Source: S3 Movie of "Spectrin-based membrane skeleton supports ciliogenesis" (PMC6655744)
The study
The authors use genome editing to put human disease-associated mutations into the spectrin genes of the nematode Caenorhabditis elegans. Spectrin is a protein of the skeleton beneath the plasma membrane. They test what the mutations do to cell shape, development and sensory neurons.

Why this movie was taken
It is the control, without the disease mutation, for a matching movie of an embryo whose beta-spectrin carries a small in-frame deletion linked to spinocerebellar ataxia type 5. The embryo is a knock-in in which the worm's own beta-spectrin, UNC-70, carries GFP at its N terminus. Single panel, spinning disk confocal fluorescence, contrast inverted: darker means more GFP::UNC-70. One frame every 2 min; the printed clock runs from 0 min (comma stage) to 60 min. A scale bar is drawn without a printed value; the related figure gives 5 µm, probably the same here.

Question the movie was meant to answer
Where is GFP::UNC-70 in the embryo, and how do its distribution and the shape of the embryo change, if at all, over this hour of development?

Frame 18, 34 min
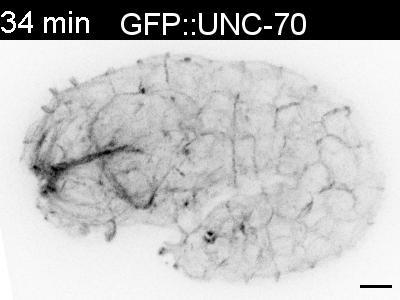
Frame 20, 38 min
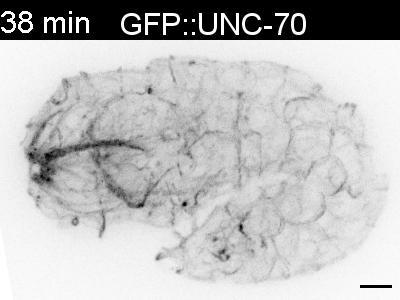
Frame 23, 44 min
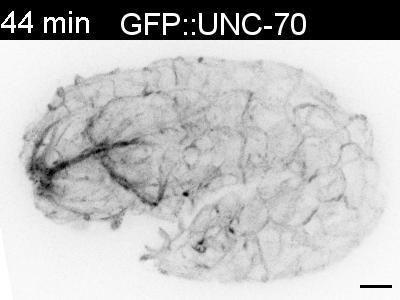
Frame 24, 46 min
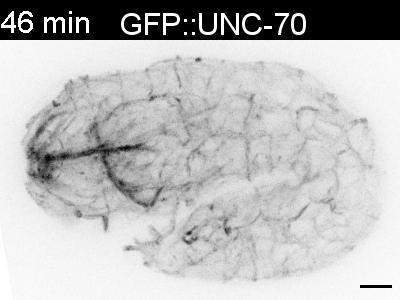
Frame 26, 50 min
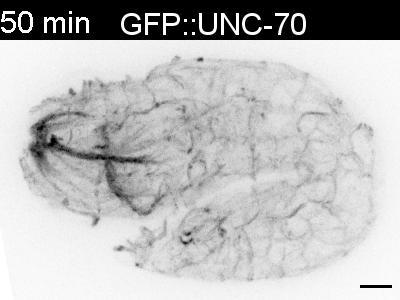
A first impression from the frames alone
UNC-70 signal shifts from epidermal borders to head tracts, with different timing in each tissue. Frames: trunk border contrast falls until about 32 min and then levels off (estimated in my summary), while the bundle, V and nose become more prominent until 60 min. Inference: uniform bleaching cannot brighten the head, so neurites may gain beta-spectrin through new expression, tighter packing of processes, or redistribution of a limited pool. Head roll and focus could also raise the signal.

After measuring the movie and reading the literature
Worm spectrin marks head nerves as they form
In one worm embryo the spectrin label on trunk skin borders fades mostly in one step while the embryo moves, and the head label grows as a nerve-like bundle lengthens and a nerve-ring-like band brightens, with no sign that spectrin passes from skin to nerves.

What cannot be tested comes first: there is no tissue or membrane marker, raw z-stack or bleaching control, so cause is untested. Everything below is one embryo unless counted.

Beta-spectrin lines the membranes of most worm cells, so this film shows whichever membranes are abundant and in view. The first reader saw trunk skin borders fade to about 32 min while a head bundle, a V-shaped arc and the nose strengthened to 60 min.

The trunk fade is real and close to a step. Mean signal falls 50.1 to 46.5 by 20 min, to 40.2 by 30 min, then stays flat. In those ten minutes trunk frames stop correlating and the dorsal trunk moves fastest. Diffuse signal falls with the borders, as a change of depth would give. Against this, borders followed by optical flow dim by about 18% and do not recover by 42 min; the mutant's tracked borders dim by about 23%. Real loss or stretching therefore remains nearly as likely as a view effect.

The head gain is real but modest: mean 71.5, about 65.5 at 26-30 min, 75.5 at 60. The bundle lengthens from 65 to about 113 px and narrows, with no gain per unit length (712 to 659), although early clipping hides some brightness. The mutant's bundle loses signal per length, so no gain is seen in 2 of 2. The arc rises from about 349 to 761 per unit length by 56 min and is 595 at 60; matched trunk lines stay near 100. It also gains in the two other embryos traced, but early, then is mostly flat.

Transfer of one pool fits poorly. The skin loses signal when the head is lowest, the head gains while the trunk is flat, and projected signal rises 14% after 30 min. The head/trunk ratio rises in 2 of 3 other movies and not in S1.

The simplest account is normal head wiring. Amphid neurons form a rosette at comma stage and extend a tight dendrite bundle to the nose over 60-90 min (PMC6400498); the nerve ring begins between bean and comma stages and keeps adding axons (PMC5874040). Identities are inferred from shape.

The source prints this embryo at 0, 10, 30 and 60 min (Fig 1F), border signal at comma stage and nerve-ring-like signal in larvae (S2B), and larval seam-cell outlines (S3 Fig), but discusses elongation only. What remains new is a rough time course, of low interest.

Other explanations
1. Redistribution of a limited pool from skin to neurites. For: trunk down, head up. Against: trunk loss is at 20-30 min when head mean is lowest; head gains at 32-60 min while trunk mean is flat (40.5-42.2); projected total rises 14% after 30 min; different cells, so intact transfer is not expected (established knowledge). Indirect loss-and-new-synthesis is not excluded. 0.03.
2. New neuronal expression or recruitment beyond added membrane. For: arc gains in 3 of 3 traced embryos. Against: no gain per length in 2 of 2 bundles, though early clipping biases this. Not separable from packing without a membrane marker. 0.3 as contributor.
3. Real fall or stretching-dilution of epidermal border UNC-70. For: tracked borders dim in 2 of 2 embryos tested, S3 and S4, without recovery. Against: confined to a movement window in S3, low correlation also in S4 (0.30-0.46 at 24-30 min); flat through continued elongation at 30-42 min in S3. 0.4 as main cause.
4. Bleaching. For: 7% trunk loss over 0-20 min. Against: trunk mean flat after 30 min, head rising. 0.1 as main cause.
5. Head roll or focus alone makes the head rise. For: head moves strongly after 36 min; arc dips at 60 and 28 min. Against: arc gains over successive sampled frames from 28 to 56 min, unlike the trunk null lines. 0.15-0.2.

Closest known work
Nearest opened: PMC6400498. Amphid neurons form a rosette at comma stage; over 60-90 min dendrites extend as a tight bundle to the nose. Same anatomy and duration by inference; uses neuronal membrane and PAR-6 markers, not spectrin.
PMC6655744 (source, opened): same movie and stills, no timing analysis.
PMC5874040 (passages opened): nerve ring begins assembling between bean and comma stages and gains follower axons; no spectrin.
PMC10308243 (passages opened): cites older embryo work with UNC-70 at many cell contacts; own images are vulva.
PMC4337613 (abstract only): beta-II spectrin lattice in cultured axons.
PMC2174577 (id recalled, not in the open collection): older UNC-70 embryo studies remain unchecked.
Left as new: only a rough intensity time course of endogenous UNC-70 on structures whose assembly is known.

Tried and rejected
Whole-region means alone: the anatomy inside a fixed fraction changes. Display offset drift: background steady (244-246, 247-249), but gain and linearity unknown. Bleaching as sole cause: rejected. My first reading that the trunk step was mostly a change of which borders are in view: weakened by tracking, so probability lowered from 0.6 to 0.5. Movement as full explanation of trunk changes: only moderate rank correlation of step size with frame correlation (-0.41 S3, -0.44 S4, -0.68 S1, -0.34 not significant S2), and S2 contrast jumps 40 -> 60 at 46-48 min. Claim that the arc levels off after 44 min: dropped, finer sampling peaks at 56. Failed scripts: checks (no output). S5 movie (cilia) not opened; not comparable.

